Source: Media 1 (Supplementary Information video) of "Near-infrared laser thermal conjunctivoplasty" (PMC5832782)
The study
The authors build a handheld 1460-nm pulsed laser, a wavelength absorbed by water, intended to treat loose, folded conjunctiva (the thin membrane over the white of the eye) by heating. They test laser settings on thawed porcine eyes ex vivo, so there is no blood circulation or healing response.

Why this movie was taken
To follow tissue structure in real time during laser treatment. It is a time sequence of repeated cross-sections (B-scans) at one location, taken with a 1310-nm swept-source optical coherence tomography (OCT) system. Grey level is the strength of back-scattered light; there is no stain or fluorescent marker. Single panel. A red arrow, labelled "Laser" in some frames, marks the laser. The B-scan covers 5 mm; resolution is 15 µm transverse and 8.5 µm axial. OCT imaging ran at 50 frames per second, but the playback speed relative to real time is not stated. The study's usual treatment is 4 pulses at 1 Hz over 4 s; the power and duty cycle for this movie are not given. No clock or scale bar is described.

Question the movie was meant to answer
Does the conjunctival tissue move or change shape during laser treatment, and if so when, where and in which direction?

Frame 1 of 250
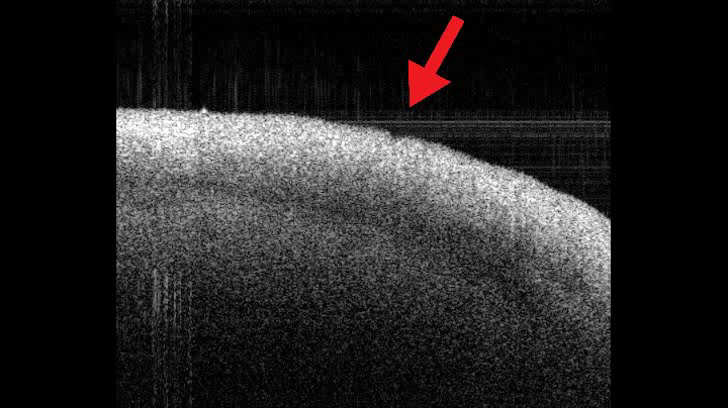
The conjunctiva here is a thin wet membrane over the white of a thawed pig eye. Its stratified epithelium, with mucus-secreting goblet cells, covers a stroma of loose collagen and elastic fibres, joined through Tenon's capsule to the dense collagen of the sclera. In life this loose attachment lets the eye rotate freely; when it becomes too slack, the membrane folds and disturbs tear spread. The experiment probes whether heat can take up the slack. Tissue water absorbs 1460-nm light, and in other collagenous tissues, heating to roughly 60 °C or more unwinds the collagen triple helix, so fibres shorten and pull on their surroundings. Without circulation or healing, any movement here should be physical rather than a cellular response.

At this moment the membrane follows the curve of the globe as a continuous, mostly smooth sheet, with one shallow notch near the arrow's tip, probably a small pre-existing crease. The superficial tissue scatters strongly, as expected of epithelium and collagen-rich stroma; a weaker-scattering band beneath may be looser, wetter tissue above the sclera, though the layers cannot be assigned with certainty. No pronounced fold, pit or heaped tissue is evident at the target, so this serves as the reference shape, although one frame cannot show whether heating has begun.

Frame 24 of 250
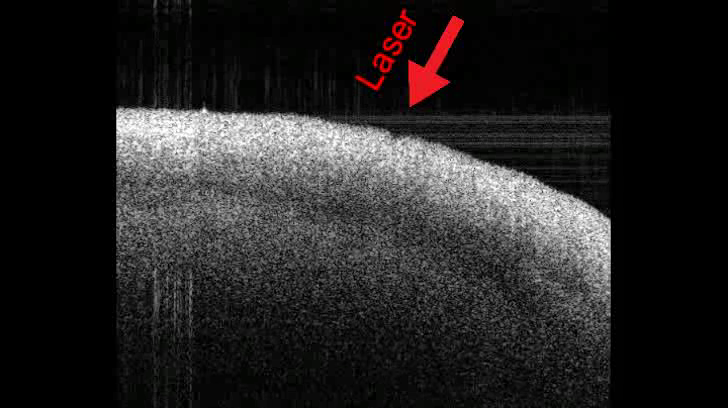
The conjunctiva shows no contraction, bulge or pit yet, and the crease, the curve over the globe and the weaker-scattering band all keep their first-frame form. This stillness says little about the tissue itself, however. The random grain in the deep, signal-poor region, which should change with every new scan, largely repeats throughout this stretch. The movie is therefore probably holding one scan while the word "Laser" fades in over frames 2-5.

The label is then best read as a caption naming the arrow, not as a sign that the beam is on. Whether tissue water has begun to warm cannot be judged: OCT back-scatter does not report temperature directly, and a repeated image could not show movement anyway. What this stretch provides is the starting shape of the membrane, including the shallow crease against which later changes can be measured, but not a test of how mechanically quiet the preparation is.

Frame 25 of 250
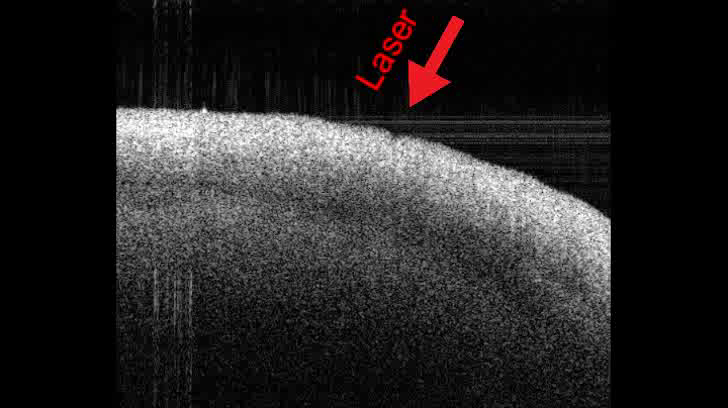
The conjunctiva is unchanged between these two frames: the crease neither opens nor closes, the surface keeps its slope down the side of the globe, and the superficial tissue keeps its thickness. The pair cannot be used as a test of the tissue, though, because even the deep random grain that should differ between two real scans is largely shared. This is probably still the same scan shown again.

An unchanged pair therefore does not argue for or against slow heating of the stroma, a brief recoil or a steam bubble. Collagen shrinkage depends on temperature and on time at that temperature, and neither can be followed until new scans appear. The small differences in grain are mostly compression flicker and carry no sign of fluid shift or collagen change.

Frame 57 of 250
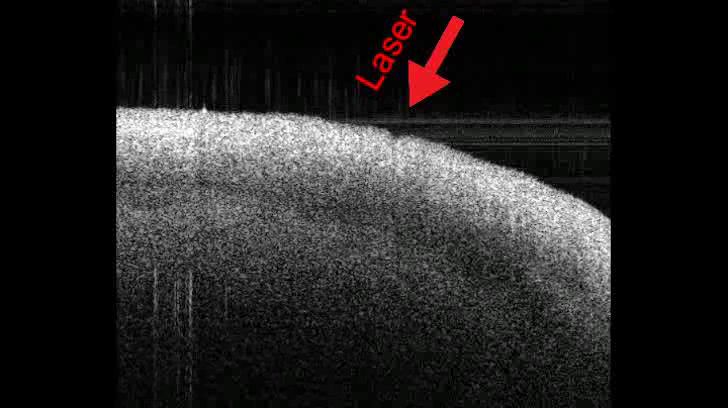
The conjunctiva still shows its starting shape, with the crease and the membrane down the side of the globe in the same place as before; neither shortening toward the target nor displacement away from it is present. As the deep random grain keeps repeating, this is probably still one held scan rather than a long quiet period of the tissue. The smoother look of the deeper band comes from image compression, not from collagen or water.

It follows that no waiting time can be read from this stretch. It does not show that the stroma resisted heating, that the collagen stayed below its shrinkage temperature, or that the laser was idle for most of a second. Only the geometry is secure: loose membrane with one shallow crease and a nearly smooth surface on both sides of it.

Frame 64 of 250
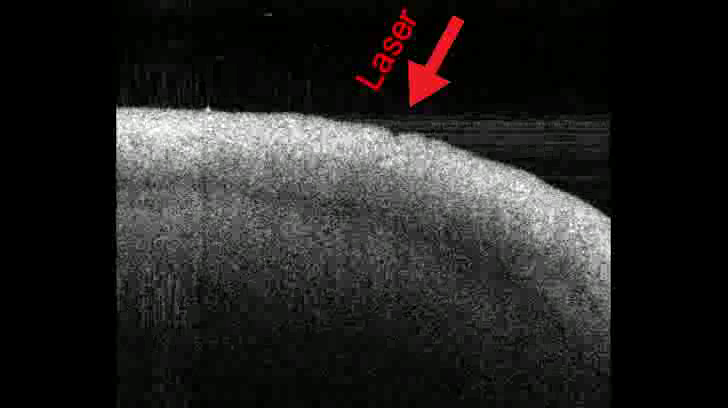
The conjunctiva begins to contract toward the laser target, from both sides at once, while its surface near the target rises. At about frame 58 the deep grain changes throughout the depth of the tissue, so new scans are now being shown. From about frames 59-60 the superficial texture slides inward: by frame 64 it has moved about 30 µm toward the target on the flatter side, about 2 mm from the crease, and about 25 µm on the steeper side, about 1.3 mm away. A bright surface point on the flatter side makes the same inward move, about 40 µm. The surface beside the crease lifts at the same time, while the far flatter side hardly changes height.

Movement in opposite directions on the two sides rules out a simple sideways slip of the globe as the whole cause. The likely cause is that stromal water has absorbed laser energy and heated collagen is shortening, with the loosely anchored membrane carrying the pull outward and gathering at the target. Bright specks also appear above the surface at frame 63; they may be droplets from heated water, though airborne particles look alike. The scleral depth keeps no trackable grain.

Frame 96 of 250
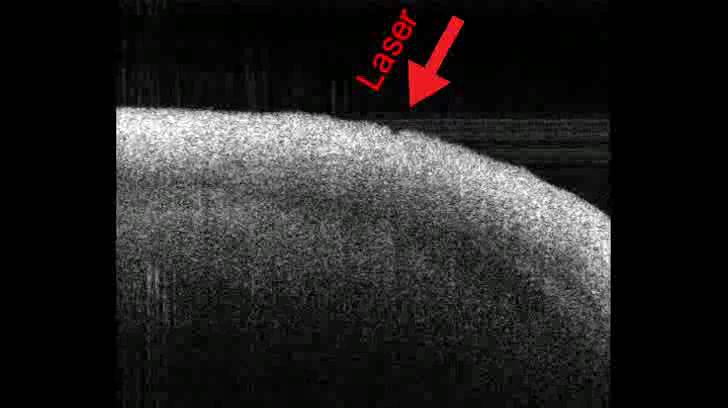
The conjunctiva completes its first contraction by about frame 68 and then mostly holds the gathered shape. The superficial membrane is drawn in by about 60 µm on the flatter side and 50 µm on the steeper side. The flatter side moves almost equally between about 1.4 and 2.3 mm from the crease, so the outer membrane slides largely as a sheet and most of the shortening is taken up nearer the target. There the surface beside the crease has risen by an image distance about as large as the inward step, probably because gathered tissue is thickening or lifting; the far flatter side keeps its height, which argues against the whole eye moving up.

After the step, the texture on both sides eases back outward by only about 5 µm by frame 96. This small relaxation in opposite directions fits cooling, elastic recovery or both. The large part that remains suits denatured collagen, whose change is irreversible in isolated collagen even after cooling (PMC3148496).

The quick step and long plateau fit one laser pulse followed by a pause. Specks drift above the tissue until about frame 81 and then disappear, as droplets from a briefly heated surface would.

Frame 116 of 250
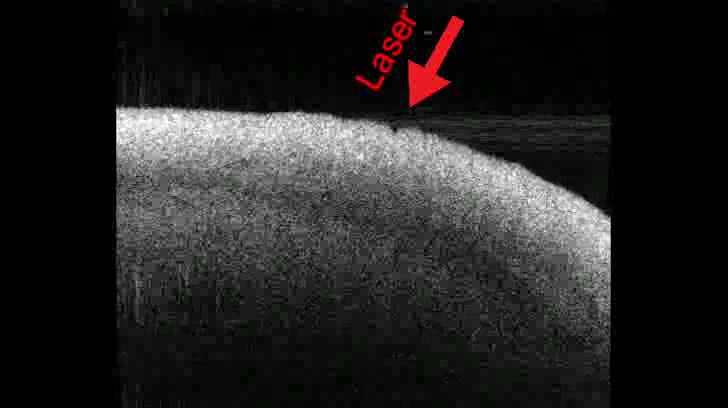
The conjunctiva keeps most of its drawn-in shape, having eased back outward by less than 10 µm, until about frame 109, when it begins a second contraction from both sides. By frame 116 the superficial membrane has moved a further 55 µm or so toward the target on the flatter side and about 45 µm on the steeper side. The crease stays nearly in place and the tissue on its steeper lip rises again, so loose membrane is being gathered against it.

The timing strengthens the pulse explanation: this step starts about 50 frames after the first, close to 1 s if the distinct frames are successive OCT scans, matching the usual 1-Hz treatment. A second pulse is therefore probably reheating stromal water and shortening collagen that the first left intact. Most of the earlier shrinkage survived the pause, more like denatured collagen than reversible thermal strain, while the small return shows that part of the strain was elastic or thermal.

Specks, absent through the pause, appear again above the tissue with this step, which ties them more closely to heating. The deeper tissue has no stable grain to follow, so scleral movement remains untested.

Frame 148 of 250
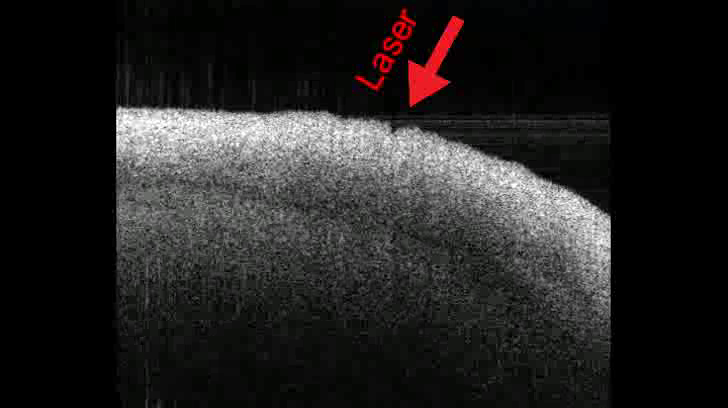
The conjunctiva finishes its second contraction by about frame 120, with a step total of roughly 70 µm inward on the flatter side and 60 µm on the steeper side. The crease becomes a deeper notch, and the surface on its steeper lip settles at a new height. The flatter side gains relief: a low swell grows beside a dip about 0.5 mm from the crease, where a faint depression already lay. Loose membrane is therefore probably buckling at existing weak folds as it is crowded toward the target.

The whole movement takes about ten frames, roughly 0.2 s at one scan per frame, which resembles the 0.2-s pulses at 1-s intervals used with this wavelength on mouse conjunctiva (PMC10053331). During the following hold, the texture on both sides eases outward by up to about 10 µm. Laser-heated porcine retina can also move partly back after irradiation ends (PMC4894600). Most of the contraction stays, so the lasting part probably reflects collagen that has denatured and shortened.

Specks float above the tissue until about frame 140 and are then gone, again following the step and fading in the pause. The deep band cannot be followed sideways, so sliding of the membrane over a still sclera is likely but unproven.

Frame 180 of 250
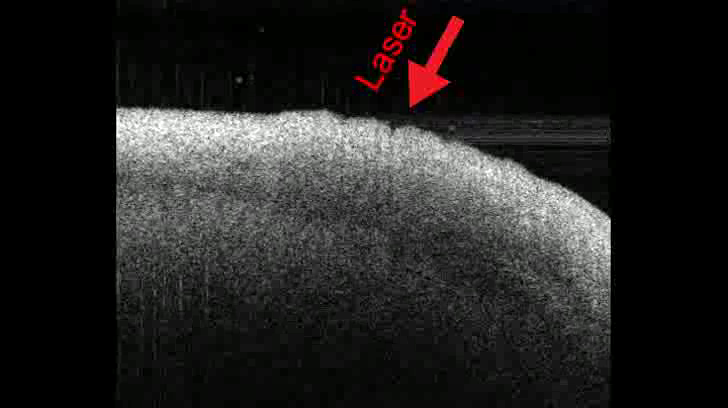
The conjunctiva holds until about frame 159, then contracts a third time, roughly 50 frames after the second step began, and finishes by about frame 170. Superficial tissue moves about 55 µm inward on the flatter side and 50 µm on the steeper side, so the pull still comes from both directions. That repeat strengthens the 1-Hz pulse reading, with each pulse reheating stromal water and probably shortening more collagen.

Unlike the first two steps, this one adds little height beside the crease. The gathered tissue instead folds more sharply: the swell on the flatter side now has an abrupt edge facing the target, and small dips roughen the steeper side. The membrane is probably wrinkling because its surface is crowded as the stroma shortens, though surface drying could add to the roughness. The whole surface, even far from the target, also sinks slightly during the step, so a small backward shift of the globe accompanies the contraction.

Bright specks return above the tissue from about frame 161, as they did around the first two steps. They may be droplets condensed from water leaving the hot surface, although airborne particles look similar. No bubble or crater is visible, and scleral movement cannot be resolved.

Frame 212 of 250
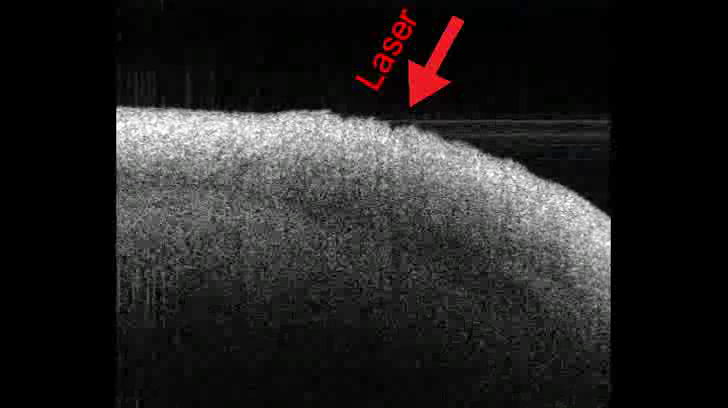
The conjunctiva keeps most of the shape its third contraction left through about frame 210. The swell, the crease and the wrinkled steeper side persist, but the texture on both sides eases outward by about 10 µm, a small relaxation compared with the roughly 50-µm step before it. Mostly retained shrinkage with slight recovery again favours denatured collagen carrying some elastic or thermal strain.

The specks above the tissue thin out, with one still present near frame 193, and none are evident from about frames 196 to 210. Their loss during the quiet phase fits droplets from a hot surface that is now cooling, though drifting particles are not ruled out.

On the 1-Hz rhythm, a fourth pulse would be due near frame 209-210. By frame 212 the texture has just reversed and crept inward by only 5-8 µm, on both sides at once. That is too small to establish a contraction on its own, but its timing and symmetry suggest that a fourth one is starting. The sclera cannot be tested, because the deep grain does not persist from scan to scan.

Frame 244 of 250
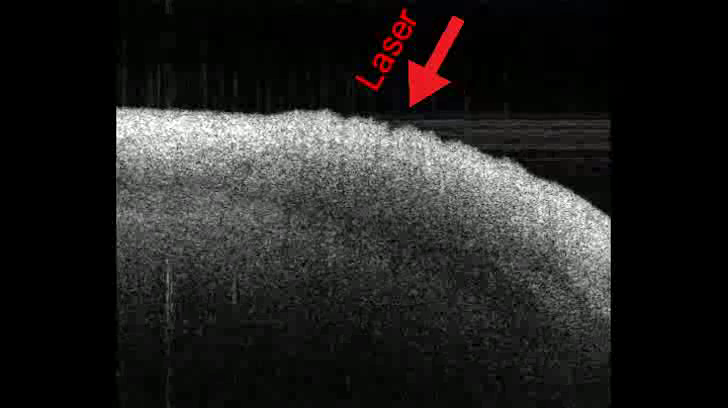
The conjunctiva contracts a fourth time, again from both sides, finishing by about frame 222. The superficial membrane moves about 35 µm inward on the flatter side and a similar distance on the steeper side, roughly two thirds of the earlier steps. The start, near frame 210, is again about 50 frames after the previous one, so four contractions now match four pulses at 1 Hz. The smaller step may mean that much of the heat-sensitive collagen has already shortened, or that the gathered, stiffened membrane resists further pull; the frames cannot separate these.

Near the target the crowding also shows as relief. Dips on the upper steeper slope deepen and small scallops stand out beside the crease. The whole surface sinks slightly during the step, far from the target too, and then partly recovers, so the globe probably shifts a little as well.

Specks reappear above the tissue from about frame 216 and continue to frame 244, as after each earlier step. Their return fits renewed evaporation and droplet formation, though airborne particles remain possible. After frame 228 the texture eases back by only a few micrometres, so the shrinkage largely persists.

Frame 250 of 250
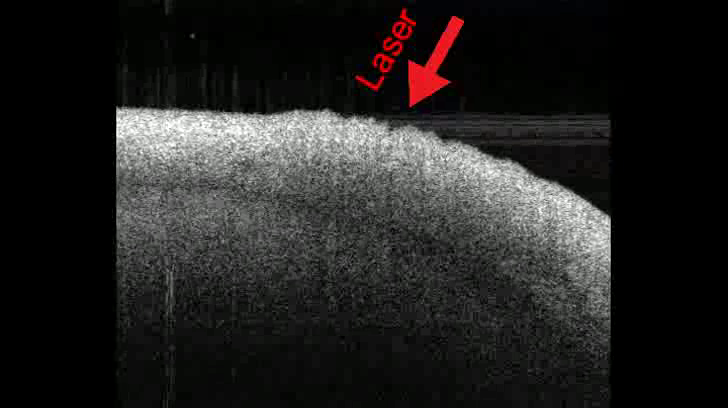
The conjunctiva ends the movie in its gathered shape. The swell, the scallops near the target and the lifted tissue at the crease stay in place, with no further contraction; since about frame 228 the superficial texture has eased outward by only about 5-8 µm, another slight relaxation.

Taken together, the membrane moved toward the target in four brief steps about 50 frames apart, each drawing in both sides and each followed by a small return. Net inward movement is about 200 µm on the flatter side, about 2 mm from the crease, and 175 µm on the steeper side, about 1.3 mm away. This fits repeated heating of stromal water, with shortened collagen gathering loose surface tissue. The last hold covers only about half a second at one scan per frame, so the movie cannot show whether the shape survives full cooling, and dead tissue cannot show how healing would remodel it.

A lone speck is still above the tissue in this last frame. It could be a lingering droplet after the fourth contraction or simply a drifting particle.

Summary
The conjunctiva is a thin epithelium on a loose collagen stroma, attached slackly enough to slide over the stiff sclera. Tissue water absorbs the laser energy and heats the stroma; in other tissues sufficient heating unwinds collagen, so its fibres shorten. In dead tissue the response should be physical.

Frames 1 to about 57 very probably repeat one scan, because even the deep random grain recurs, so they give the starting shape but no waiting time. The membrane then moved toward the target from both sides in four brief steps, beginning near frames 59, 109, 159 and 210 and each lasting about ten frames. Inward steps were roughly 60, 70, 55 and 35 µm on the flatter side and 55, 60, 50 and 40 µm on the steeper side. Between steps the tissue eased back by up to about 10 µm, keeping most of each contraction. The first two steps also lifted the surface beside the crease; later ones mainly sharpened a swell and scallops. Specks appeared above the tissue around every step and faded in the pauses.

If distinct frames are successive scans, the steps are about 1 s apart, matching 1-Hz pulses. Related mouse work used four 0.2-s pulses at 1-s intervals (PMC10053331). Collagen shortening is the likely cause, but the frames show neither temperature nor molecular structure.

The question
Yes: the conjunctiva moves and changes shape, converging on the laser target. Tissue on the flatter side moves toward it by about 200 µm in total, and tissue on the steeper side moves the opposite way by about 175 µm, so a sideways slip of the globe cannot explain the pattern. The surface near the target rises, mostly by frame 121, while the far flatter side keeps nearly the same height; the rise is not given in micrometres because the vertical scale is not stated.

The movie answers clearly that the surface deforms, when the steps fall relative to one another, and in which in-plane direction. It cannot give true laser on and off times, out-of-plane motion or lateral scleral movement, since deep grain does not persist. A slight sinking of the whole surface in the third and fourth steps suggests that the globe also shifts a little.

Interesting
1. The surface forms dips roughly 0.2-0.5 mm apart near the target, several of them at faint dips already present at the start. The superficial layers may buckle at existing weak folds as the stroma shortens. The dips are clear; the mechanism is a moderate-confidence guess. Histology, and repeating treatment with the epithelium removed or the surface kept wet, would separate buckling from drying.

2. The fourth contraction is only about two thirds of the earlier ones, and each step is followed by a small outward return. Heat-sensitive collagen may be running out, or the gathered membrane may resist more pull; the return may be cooling or elastic recovery. Confidence is moderate for the sizes, low for the causes, from one run. Recording pulses and temperature while varying pulse number would test this; second-harmonic imaging would show how much fibrillar collagen remains.

3. Beneath the swell and crease, the signal from the tissue below the weak band falls by about a tenth between the pauses after the first and fourth steps, while the far flatter side hardly changes. The strongly scattering layer does not clearly thicken. Coagulated tissue above may pass less light, as heated cornea turns opaque (PMC11352736), but compression alters deep contrast, so confidence is low. Uncompressed, polarization-sensitive OCT with matched histology could test for loss of collagen birefringence.

